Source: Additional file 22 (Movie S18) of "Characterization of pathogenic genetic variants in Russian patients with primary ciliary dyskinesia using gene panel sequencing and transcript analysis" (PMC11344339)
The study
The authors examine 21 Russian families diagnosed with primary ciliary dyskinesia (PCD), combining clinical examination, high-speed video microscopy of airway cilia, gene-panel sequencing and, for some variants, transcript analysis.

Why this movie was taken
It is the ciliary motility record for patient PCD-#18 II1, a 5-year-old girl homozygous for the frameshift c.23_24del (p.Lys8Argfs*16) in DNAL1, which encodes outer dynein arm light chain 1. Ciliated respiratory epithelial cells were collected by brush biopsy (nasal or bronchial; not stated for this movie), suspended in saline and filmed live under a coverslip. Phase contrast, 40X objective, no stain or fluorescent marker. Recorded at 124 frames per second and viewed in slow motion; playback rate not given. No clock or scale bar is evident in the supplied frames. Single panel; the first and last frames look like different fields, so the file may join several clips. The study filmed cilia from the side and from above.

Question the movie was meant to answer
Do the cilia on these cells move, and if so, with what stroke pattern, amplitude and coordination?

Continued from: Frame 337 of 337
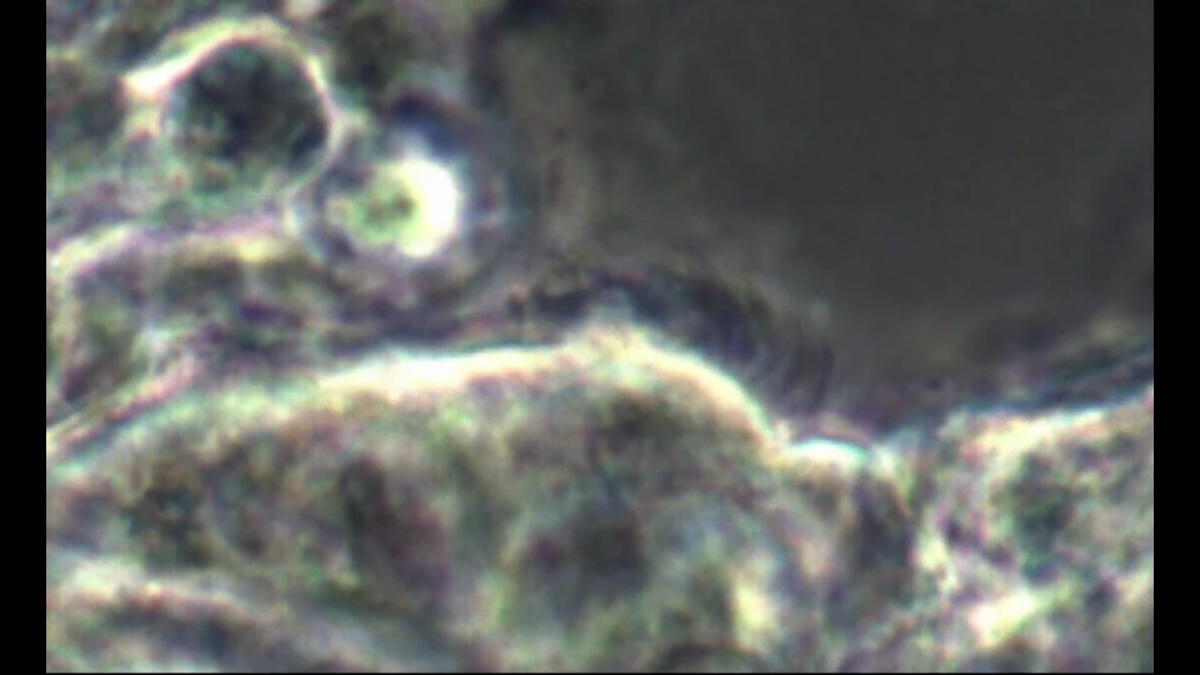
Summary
Airway cilia bend when dynein arms slide neighbouring microtubule doublets. Outer arms supply most of the power, and coordinated strokes move mucus. Homozygous DNAL1 frameshift probably removes functional LC1, an outer-arm light chain. Times assume one file frame per recorded frame.

In the first strip (frames 1–169, about 1.35 s), the dense fringe and most clumped cilia stayed still. A few cilia moved. One at a dark tuft crept outward and snapped back twice (about frames 101–105 and 146–151), each snap taking some 30–40 ms, and separate cilia nearby swung slowly at other times. Particles in the saline drifted along the strip, probably in passive flow.

The recording then cut to a second patch (frames 170–337, about another 1.35 s). The crest and the neighbour's fringe held still, but one cilium on the dome's flank swung inward three times (near frames 176, 264 and 334) and outward between (near 213 and 296). A second flicked back near frame 328. No wave passed between cells.

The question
The movie largely answers this. Most cilia do not move, and none beats normally: at 10 Hz each patch would have shown about a dozen beats. In another patient's film from this study (PCD-#019), cilia beat regularly at 12–13 per second on the same time assumption.

A few cilia do move. The clearest repeats about every 0.6–0.7 s, roughly 1.5 per second, with a swing of about half its visible length. The strip's tuft cilium leaves slowly and returns quickly. Neighbouring cilia do not keep time, so there is no coordination. "Largely immotile with sparse, slow residual strokes" describes this better than "completely immotile". The movie cannot show which dynein arms remain, or prove that DNAL1 loss, and not partly reduced ATP, is the cause.

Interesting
1. A repeating slow stroke on the flank (frames 170–337). The path recurs while the cell border stays nearly fixed, so inner arms or a few residual outer arms might drive it. Confidence that it moves and returns: high; that it is active: moderate to high; in the motor responsible: low. Electron tomography, or adding ATP or a dynein inhibitor to permeabilised cells, would test this.

2. Slow departure and fast return at the tuft (frames 61–151). This could be a weak beat cycle, or a cilium that sticks to mucus and springs free. Confidence in the motion: high; in the cause: low. Filming after a mucolytic wash, or in regrown air–liquid interface cultures, could separate these.

3. A particle with a thin tail in the saline (clear by frame 85 and still present at 169). It might be a shed cilium, a bacterium or a mucus thread, and it is carried along with a neighbouring particle. Confidence in its identity: very low. Acetylated tubulin and DNA staining, plus culture, could identify it.

